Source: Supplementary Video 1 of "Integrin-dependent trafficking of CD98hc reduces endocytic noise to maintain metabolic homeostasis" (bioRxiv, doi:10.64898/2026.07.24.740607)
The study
The authors compare how antibodies against two cell-surface proteins, the transferrin receptor (TfR) and CD98hc, are taken up and moved inside cultured human cells, and test which proteins control CD98hc traffic.

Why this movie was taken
It is part of the basic comparison of the two antibodies in living cells. It shows brain endothelial cells made from human induced pluripotent stem cells (iCE-BECs, day 14), given a fluorescently labelled TfR antibody for 3 hours; a companion movie shows the CD98hc antibody. Single panel, one channel in greyscale: bright signal is the TfR antibody. No other structure is marked. Live fluorescence microscopy, 100x oil objective, 37 °C. For this assay the methods give 4 frames per second for 30 s, with two z-sections 1 µm apart, but the file has 200 frames, so the exact timing is unsure; no clock is printed. Scale bar 10 µm.

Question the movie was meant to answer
Where is the TfR antibody in these cells, what shapes do the labelled structures have, and how do they change or move over time?

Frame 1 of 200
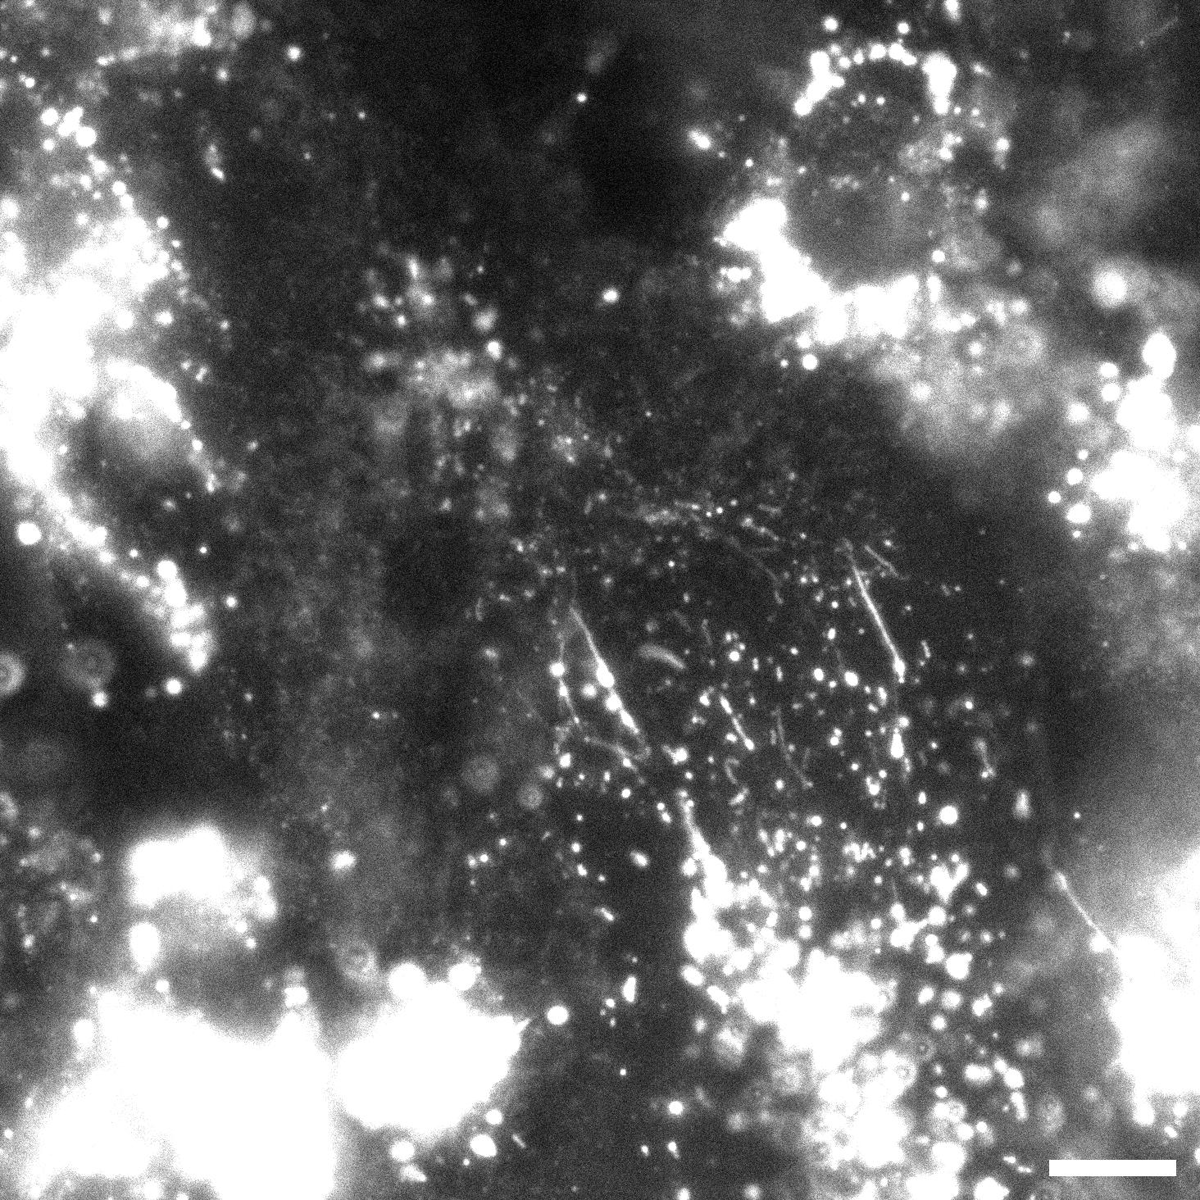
After 3 hours of feeding, these endothelial cells have loaded the TfR antibody into an extensive internal membrane system. TfR normally carries iron-laden transferrin in through clathrin-coated pits. Sorting endosomes then release the iron, and the receptor returns to the surface directly or through recycling endosomes near the nucleus, often leaving in narrow tubules. In brain endothelium, TfR is also studied as a route for carrying antibodies across the barrier. Because an antibody can crosslink receptors and divert some to lysosomes, the label reports where antibody sits, which need not match the unperturbed receptor.

The cells hold it in three forms. Dense pools, too bright to resolve, fill cell bodies and partly ring a dark oval that is probably a nucleus, as expected for clustered recycling and late endosomes. Separate round vesicles, many up to about a micrometre across, scatter outward from one pool into a thin, flat region. There the cell also draws antibody-bearing membrane into slender tubules, the longest about 10 µm, some with bright swellings along them or at one end. Their straightness and similar orientation suggest they lie along microtubules, which are unlabelled. The movie can now test whether these tubules extend, break or carry cargo, and which vesicles travel.

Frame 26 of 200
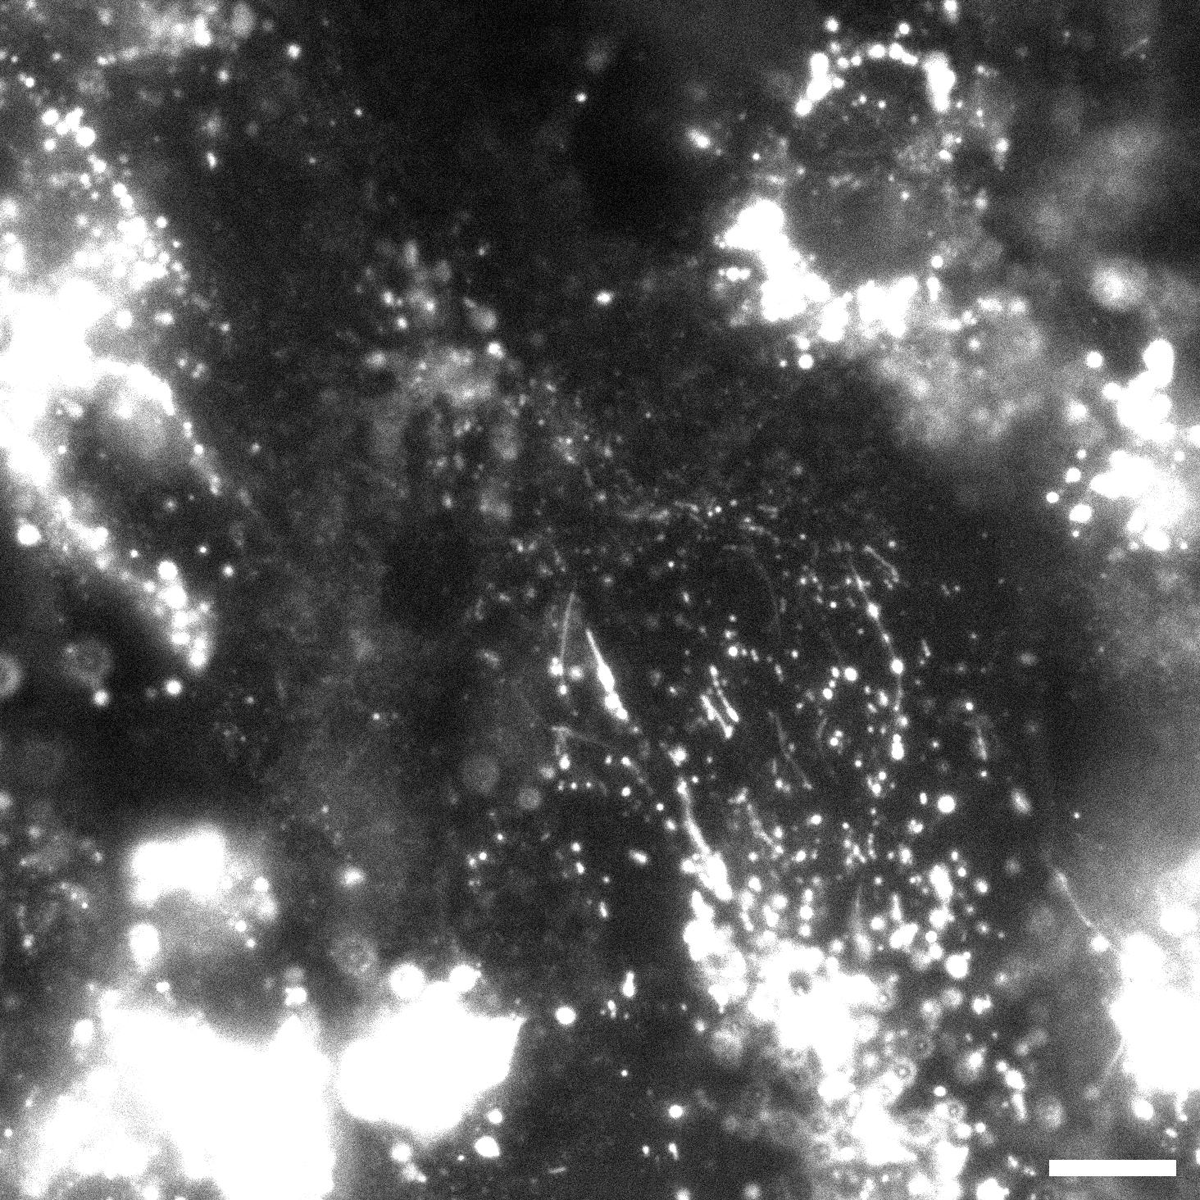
The cells keep remodelling the antibody-carrying tubules in the thin region, and move them both ways, while the dense pools and most of the larger round vesicles hardly move. The clearest traveller is a short, curved tubule that glides steadily about 6 µm toward the dense pool and straightens. A second short tubule meets it by sliding about 3.5 µm outward until about frame 16, then slips back about 1 µm, so the two end side by side. Such directed, opposed movement suggests motors on neighbouring microtubules, perhaps dynein for the inward run if the pool surrounds the microtubule-organising centre, and a kinesin for the outward one.

The long tubule on the left shortens to its bright, swollen middle, and a fine process rises beside it from a stationary vesicle. The long tubule on the right loses its even brightness and becomes a thin thread with beads along it. Membrane may be gathering into beads before fission, though no separation is clear, and mild bleaching could add to the dimming. Near the pool, another tubule lengthens and then becomes patchy. Together these changes fit endosomal membrane being pulled out and drawn back, but they do not show antibody reaching the surface.

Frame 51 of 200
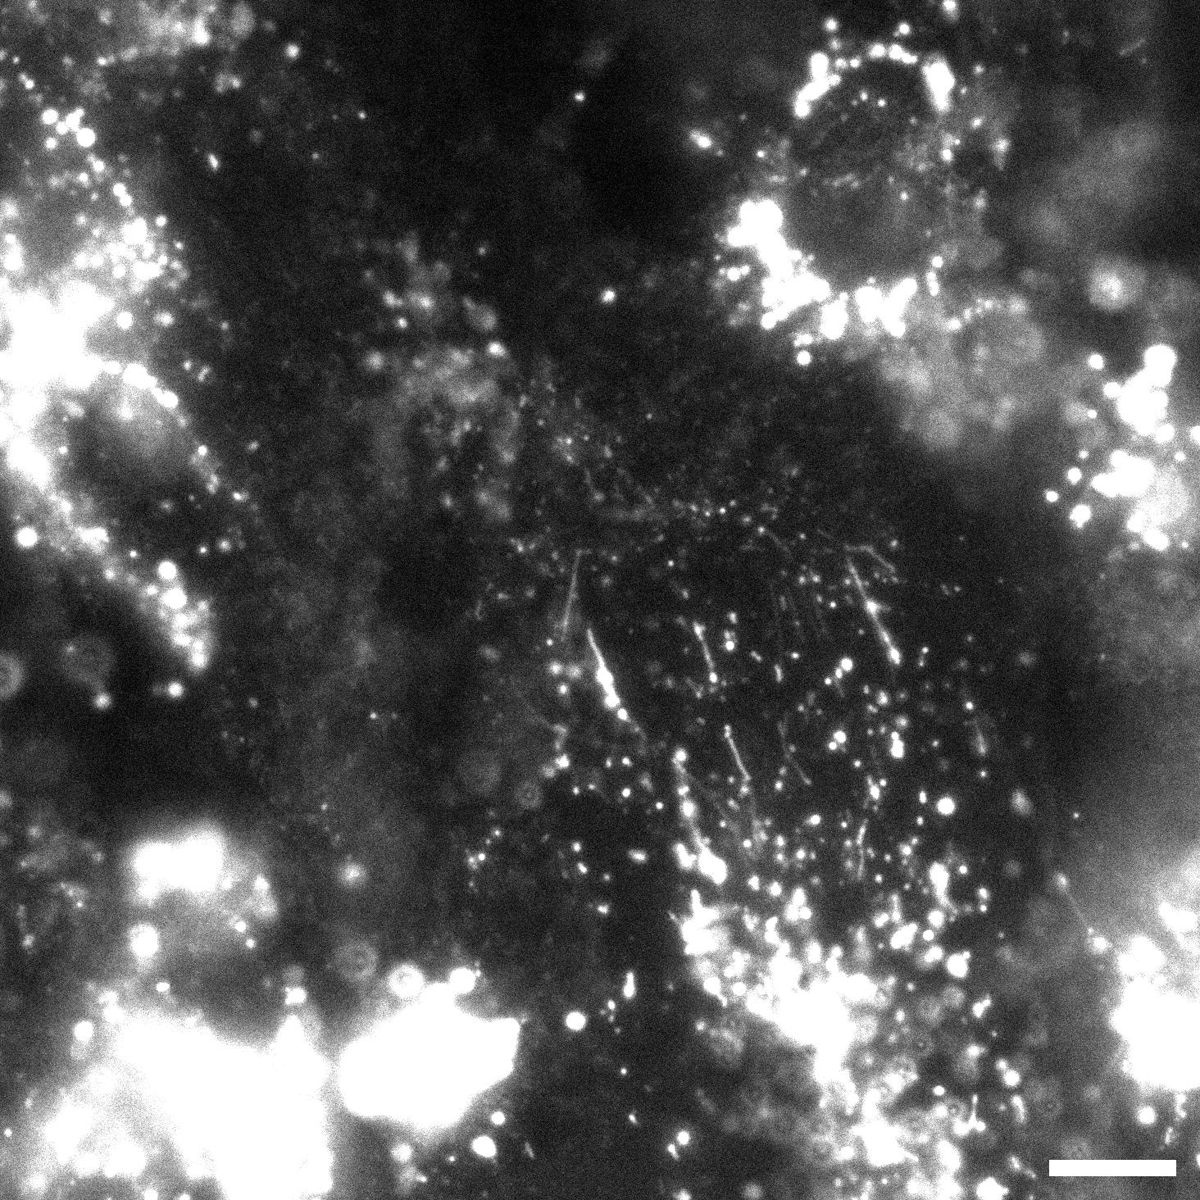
The endothelial cells go on moving antibody-loaded tubules both ways, so traffic in this thin region is not simply a return to the dense pool. The two short tubules that lay side by side slide apart end to end, one about 3.5 µm toward the pool and the other a similar distance outward, then both nearly stop. Sliding lengthwise in opposite directions and then pausing suggests dynein and a kinesin working on closely spaced microtubules. Another thin tubule moves outward from the edge of the pool.

The right-hand tubule lets go of its lower end. At about frames 28–30 its lower thread parts from a small punctum and shrinks back into the terminal bead within roughly eight frames, leaving the punctum behind; the upper segment then looks more even, with fainter beads. This recoil suggests a thread under tension that was either cut or released from an attachment, which the antibody alone cannot tell apart. The fine left process has a simpler story. It slides outward, its outer tip by about 3 µm and its inner end by about 2 µm, so movement alone explains why it now lies clear of the vesicle. The pools and most large vesicles stay put, perhaps as later, less mobile compartments.

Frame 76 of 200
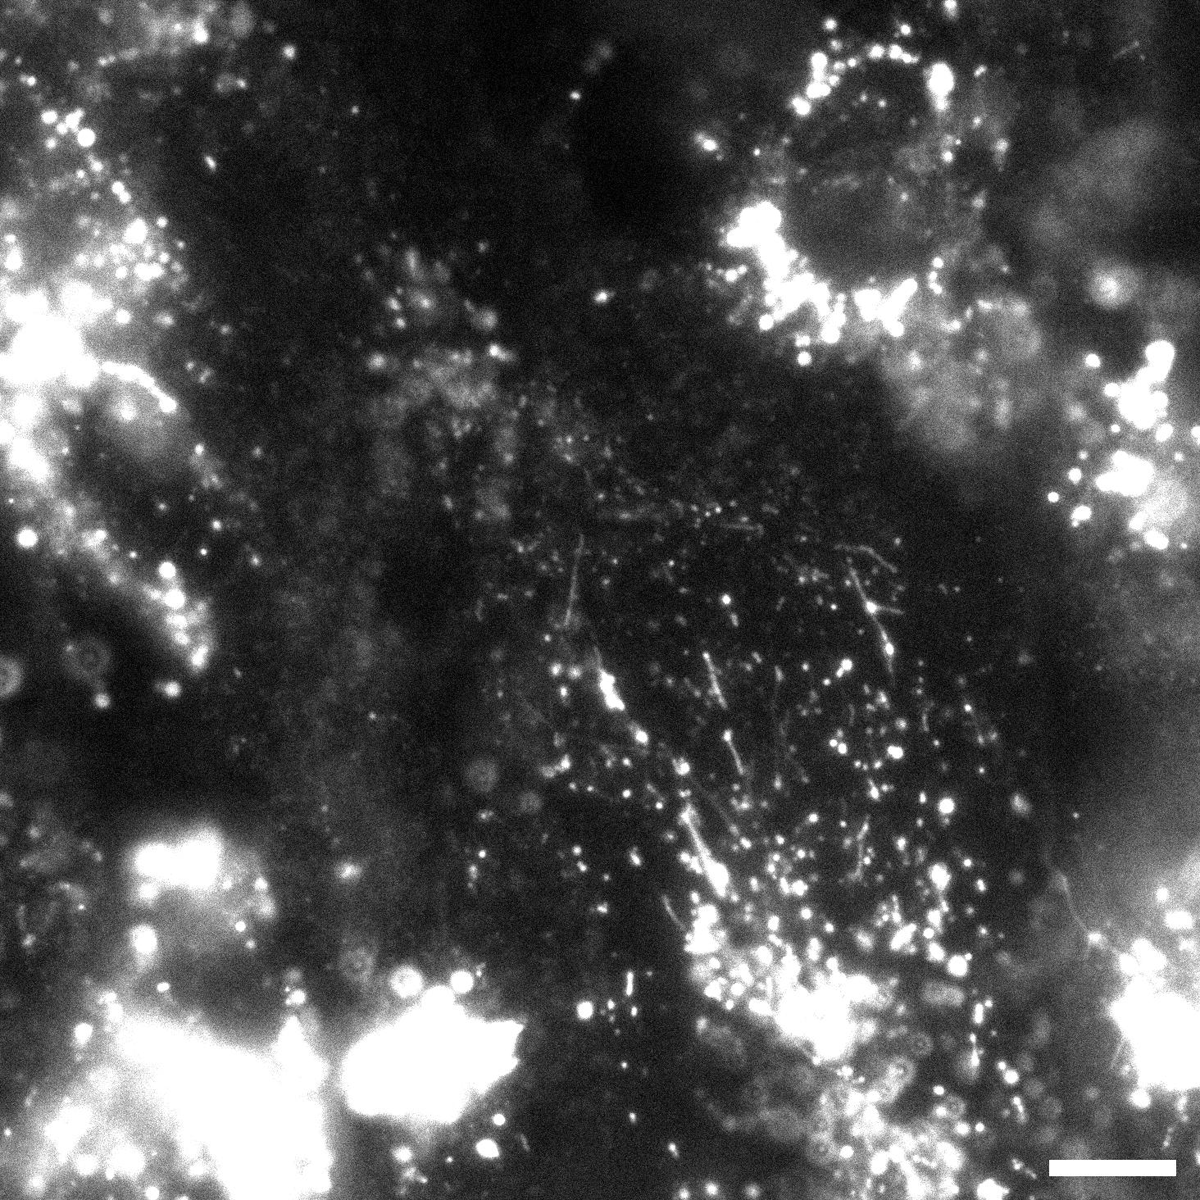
The endothelial cells keep reshaping their antibody-loaded tubules, and beading now looks reversible. Beside the dense pool, a chain of beads becomes a smooth, straight tubule about 7 µm long, with a large swelling at its pool end. Tension along the membrane could draw the beads out, though a tubule sliding into place among separate vesicles would look similar. This weakens my earlier suggestion that beading is a step toward fission.

The left tubule redistributes membrane: its upper arm thins and draws back, while its terminal bead moves about 2 µm toward the pool, probably pulled by a motor. The upper short tubule creeps a similar distance the same way, while its former partner hardly moves, narrowing their gap.

The right-hand tubule gains a clear side projection of 2–3 µm at a bead, either a new branch or a second tubule crossing it. Another fine tubule extends outward from the pool edge, so traffic remains bidirectional around largely stationary pools.

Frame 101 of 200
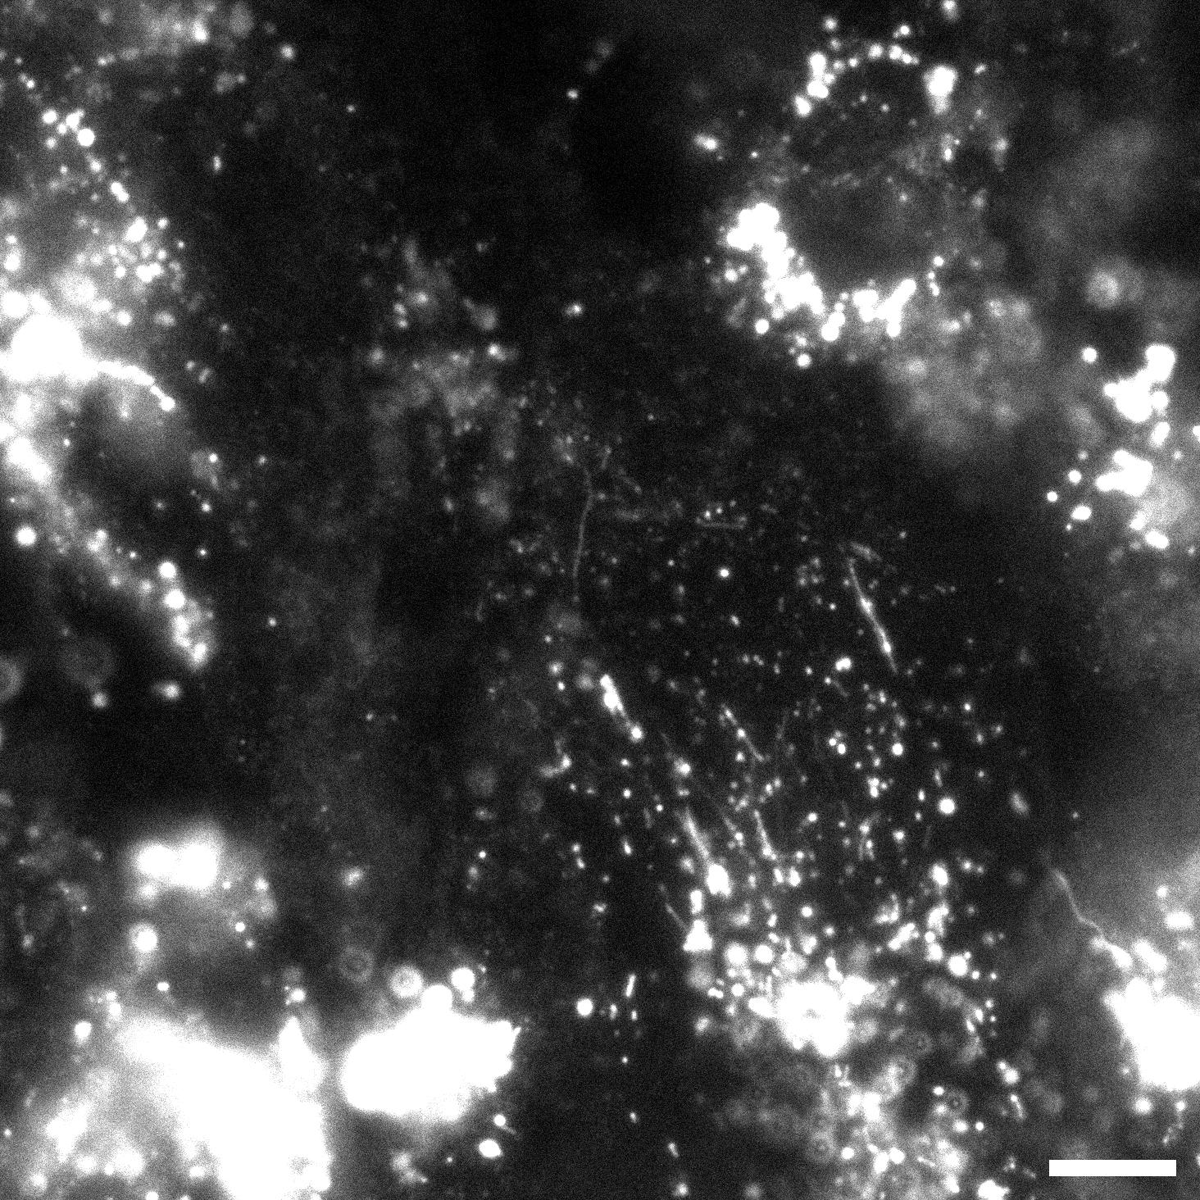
The endothelial cells now run both short tubules toward the dense pool, so this stretch favours inward traffic. The lower one travels about 7 µm and its follower about 4.5 µm, both steadily, reopening the gap between them. The lower tubule barely moved in the last interval, so its paused state was temporary, as when motors switch off or oppose each other before dynein wins.

Farther out, the fine left tubule goes the other way. Both its ends advance about 3.5 µm, so it slides as a whole at a nearly constant 7 µm length, until its tip meets a faint short segment that already lay ahead. It heads toward a dim vesicle cluster on the far side of the thin region, so the motor could be a kinesin, or dynein if that cluster marks a microtubule-organising centre. The right-hand tubule loses its side projection and becomes a more even, straight thread of about 9 µm that keeps two swellings. The projection was therefore transient, either a retracted branch or a tubule that crossed and left. In the neighbouring cell, a curved tubule from the pool brightens, perhaps filling with antibody-loaded membrane, though a focus shift could also explain it.

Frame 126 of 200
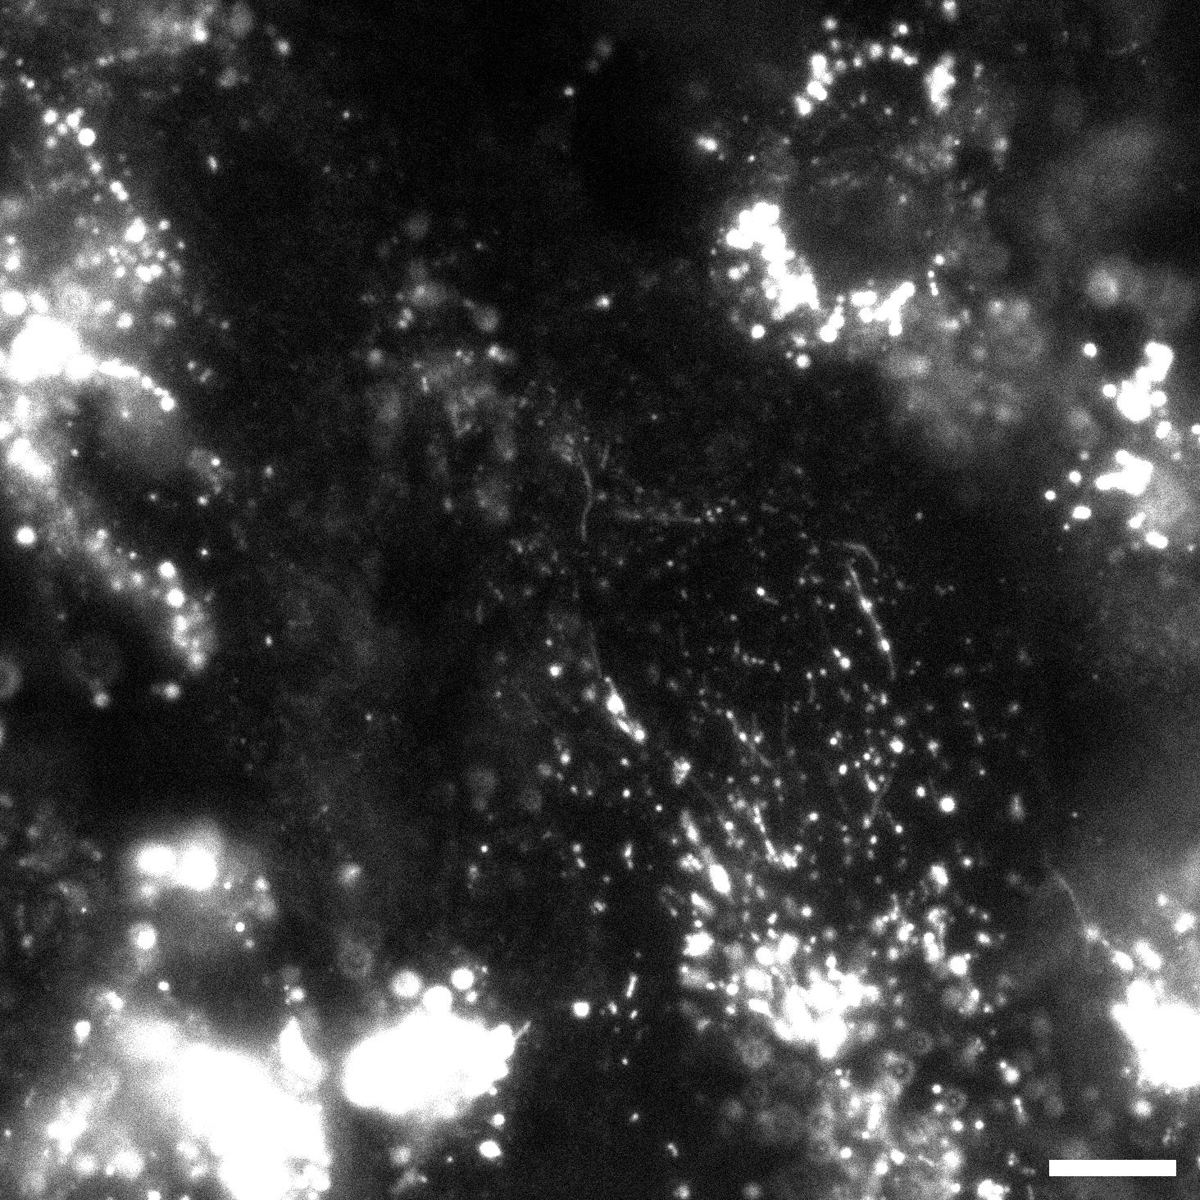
The endothelial cells pause the two short tubules near the dense pool. After their inward run both stay almost in place, as when their motors disengage or pull equally in opposite directions.

Farther out, the membrane keeps moving and changing shape. The fine left tubule slides another 3 µm or so away from the pool and bends as it runs into the dim vesicle cluster ahead, keeping roughly its length, so it probably follows a curved track. The right-hand tubule also keeps its length and its two swellings, but the thread between them thins and a small third bead stands out. The beads become stronger relative to the thread without any break, so beading need not lead to fission. A fine curved segment, about 3 µm long, also becomes clearer around its outer tip, though it may be a separate tubule. Below the fine tubule, the thick left tubule gains a thin outward thread about 4 µm long, perhaps pulled by a kinesin or perhaps a separate tubule meeting it.

One round vesicle travels about 3 µm steadily, so not every vesicle is parked. The pool now resolves into more separate vesicles, but the field is steadily bleaching, so less glare or a focus shift could explain that.

